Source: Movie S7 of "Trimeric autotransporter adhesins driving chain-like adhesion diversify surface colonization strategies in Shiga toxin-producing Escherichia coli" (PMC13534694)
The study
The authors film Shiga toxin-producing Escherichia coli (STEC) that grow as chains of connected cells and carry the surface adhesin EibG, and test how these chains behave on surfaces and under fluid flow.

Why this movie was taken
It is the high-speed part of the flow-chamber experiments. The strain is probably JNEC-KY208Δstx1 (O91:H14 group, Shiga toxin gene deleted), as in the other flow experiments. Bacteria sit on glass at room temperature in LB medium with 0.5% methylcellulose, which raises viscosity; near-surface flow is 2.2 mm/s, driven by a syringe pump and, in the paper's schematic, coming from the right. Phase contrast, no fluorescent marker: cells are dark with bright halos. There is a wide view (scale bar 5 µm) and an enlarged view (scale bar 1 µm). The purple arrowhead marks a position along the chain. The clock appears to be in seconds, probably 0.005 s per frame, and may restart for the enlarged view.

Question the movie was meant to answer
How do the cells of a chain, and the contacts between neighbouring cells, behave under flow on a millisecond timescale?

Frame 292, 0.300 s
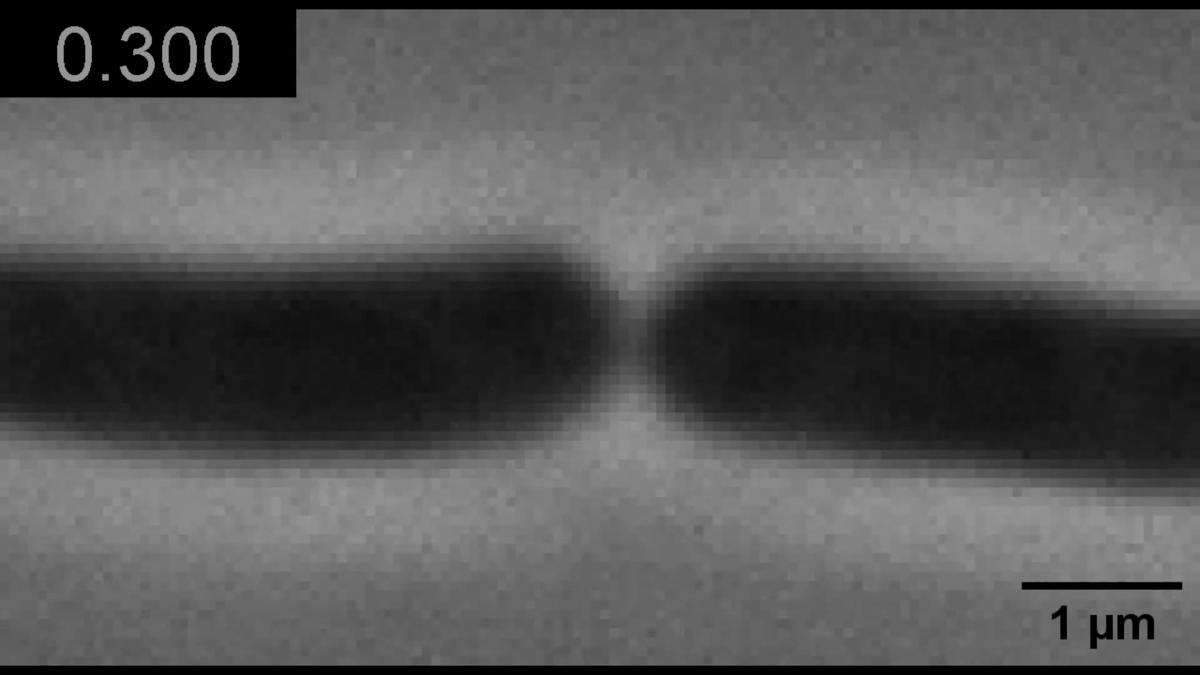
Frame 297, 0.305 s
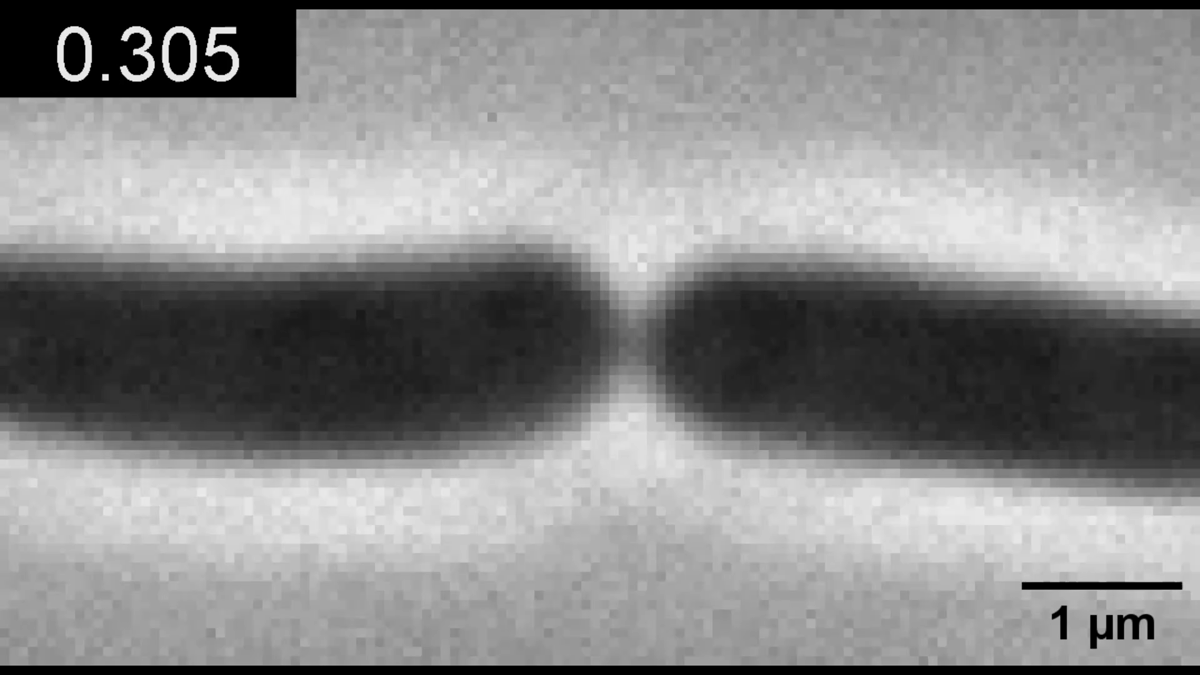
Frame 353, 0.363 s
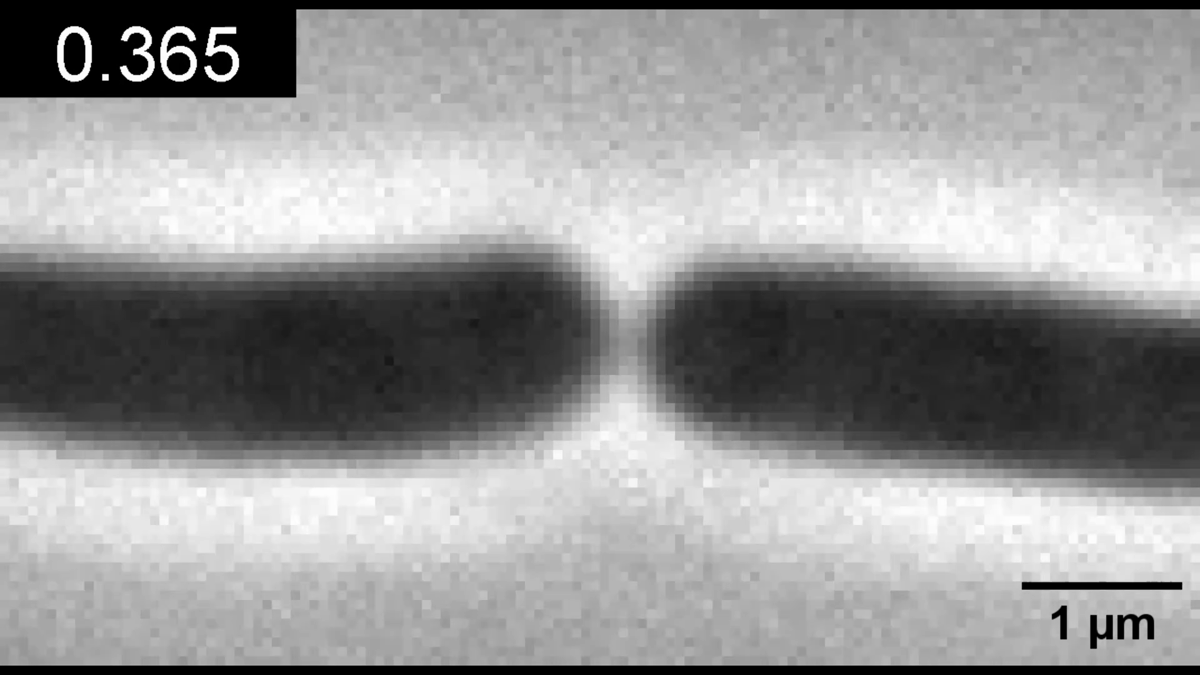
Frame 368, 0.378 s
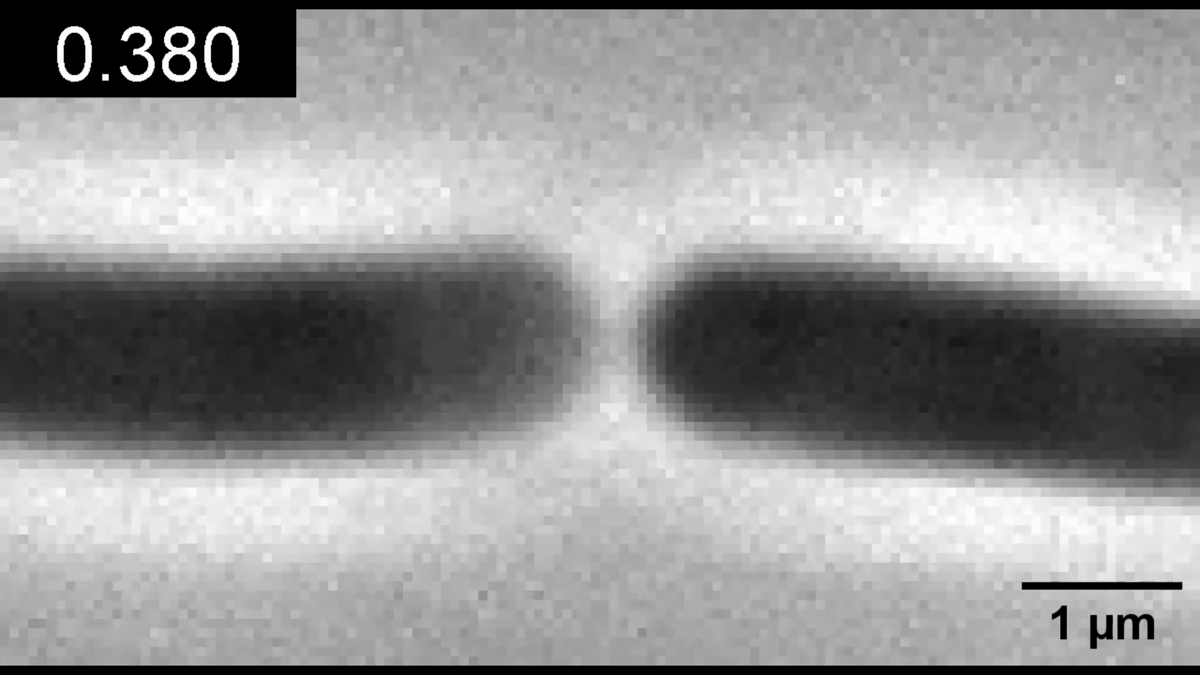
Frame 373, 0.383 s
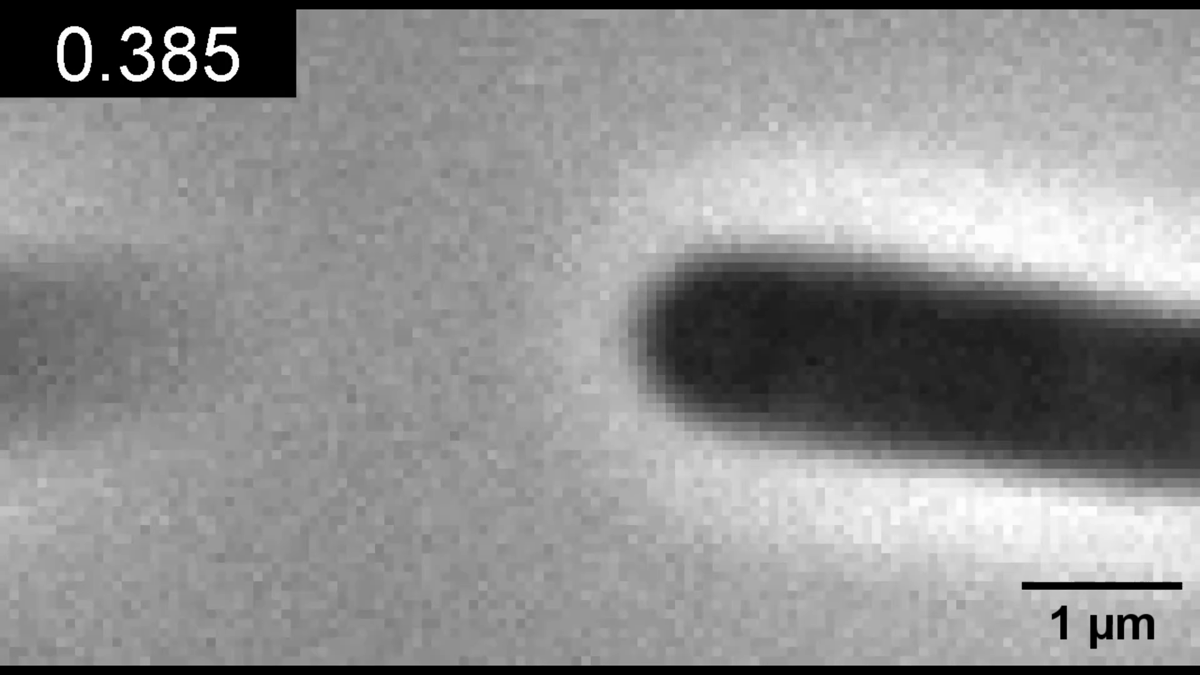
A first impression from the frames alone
The contact opens by about 0.1 µm while the chain is still almost fully held, then lets go within milliseconds. Seen: from about 0.350 to 0.375 s on the clock the downstream cell creeps about 0.1 µm along the flow (about 4 µm/s). It departs during the 0.380 s exposure and then drifts at about 1 mm/s. Established: at this scale motion is overdamped, so speed scales with unbalanced force. Inference: creep at roughly 0.4% of free speed means nearly all the drag was still carried during the opening. The contact did not simply fade away; something lengthened or slid by about 0.1 µm under nearly full load. If EibG spans only tens of nanometres, one layer of facing molecules would struggle to do this. Candidates are turgid poles flattened together and peeling apart, links detaching and rebinding as the surfaces slide, outer-membrane tethers pulled from the poles, or glass contacts under the seven cells carrying the load while slipping. No tether is resolved. The shift is only one to two camera pixels, but it persists between images and appears in both views.

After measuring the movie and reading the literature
Bacterial chain link stretches, then snaps under flow
In the one breakage filmed at high speed, the contact between two E. coli cells in a chain widened by about a tenth of a micrometre over some 30 milliseconds and then released within a few milliseconds; the paper already reports this gradual widening and sudden rupture, but the text I read gives no numbers.

What could not be tested comes first. There is one high-speed breakage, no force or molecular readout, and no measurement showing that all seven lost cells were free of the glass. The cause of the stretch is therefore open.

The movement itself is real. I registered each of nine cells separately in the wide view. By 0.375 s, 7 of 7 downstream cells had moved along the flow, cells 3 to 7 by 100 to 108 nm and the two tail cells by 95 and 74 nm, while 2 of 2 anchored cells moved 3 to 4 nm. Only 1 of 8 contacts opened, by 101 nm. Noise is about 2.6 nm per image. The enlarged view, from the same recording, gives 94 nm for the downstream pole, but also an apparent shift of up to 22 nm of the anchored pole. I attribute that to the brightening gap, because the wide view shows that cell still.

The creep averages 3.5 µm/s and is uneven. After release the fragment drifts at 1.0 mm/s from its first fully displaced images. At this scale motion is overdamped, so over 99% of the drag was still carried by something during the opening. The drag is of nanonewton order, an estimate that depends on the paper's viscosity.

Whether the contact or the glass carried it is less secure. When a neighbouring chain let go at 0.275 s, cells 1 to 4 swung sideways freely. Cells 5, 6 and 7 moved only 60, 18 and 6 nm, which fits a chain held at its upstream end but also fits cells stuck to glass. I favour progressive yielding of the contact (about 55%) over slipping glass contacts (about 25%). Membrane tethers and fimbriae remain possible. Type 1 pili uncoil under flow at a similar speed (PMC3683016), though many would be needed. The argument that EibG is too short is unproven: YadA is about 23 nm, and I found no EibG length.

The paper already reports the central fact: 'The intercellular distance gradually increased and then suddenly ruptured', and its Fig. 3F legend mentions elongation of that distance. The figure image was not available, and Fig. S1 was not opened. None of the three other movies opened can test repetition, being too slow and coarse. What remains new is the set of numbers for one event, and the question of which part stretches.

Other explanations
1. Glass contacts under cells nearest the break carry the load and slip, pole links already gone (about 25%). For: during 0.27-0.345 s cells 5, 6 and 7 moved sideways only 60, 18 and 6 nm, so they could be attached; uneven creep also suits slip. Against: cells 1-4 swing freely (cell 1 by eye; cells 2-4 by 741, 335 and 139 nm), the amplitude falls smoothly as for a chain held at its upstream end, and all seven leave together.

2. Pole rounding or elastic recoil (may combine with the best explanation). For: parallel opening near 0.1 µm. Against: elastic strain alone should settle at once, not creep.

3. Outer-membrane tethers as the main element (about 10%). For: could span 0.1 µm. Against: none seen, and nN would need many (tether force recalled, not looked up).

4. Uncoiling of fimbriae between poles (about 7%). For: type 1 pili uncoil under flow at about 8 µm/s at 23 pN (PMC3683016). Against: nN needs many pili; not shown in this strain.

5. Peeling by rotation: no clear hinge, but a small one is not excluded.

6. Artefact (under 3%): drift is excluded by 2 of 2 still anchored cells. The two views share one recording, so they are not independent data.

7. Extra load after the neighbouring chain let go at 0.275 s as trigger: timing only, n = 1.

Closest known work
PMC13534694 (source, opened): same event; reports gradual widening then sudden rupture. Left as new: only the numbers for this one event (0.1 µm, 3.5 µm/s, 0.35% of free speed, 1 of 8 contacts).

PMC12511318 (opened, passages): EibG and EibD chains form by homotypic polar contacts, presumed low affinity and cooperative binding; no rupture dynamics in the passages read.

PMC3683016 (opened, passages): type 1 pili extend under chamber flow at about 8 µm/s; similar load-bearing extension, but cell to surface and another appendage.

PMC7247746 (opened, passages): YadA about 23 nm, SadA about 108 nm, BadA about 240 nm; no EibG length found.

PMC4999543 (abstract only): millisecond daughter-cell separation by mechanical crack propagation of the dividing cell; not adhesin contacts.

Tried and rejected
Threshold gap width along the axis is biased by gap brightening: the anchored pole's edge seemed to move upstream a few px and returned after release, so whole-cell registration was preferred. Zoom registration of the anchored pole gave -7 to -22 nm, against the reading that it is still; the wide view gives 3-4 nm. Tracking of cell 1, and of cell 2 before 0.30 s, fails because they rotate too far. Smooth constant-rate creep is rejected under a simple noise model; the steps are not read as molecular events. The earlier claim that most of the seven cells were free of the glass is narrowed to 4 of 7.

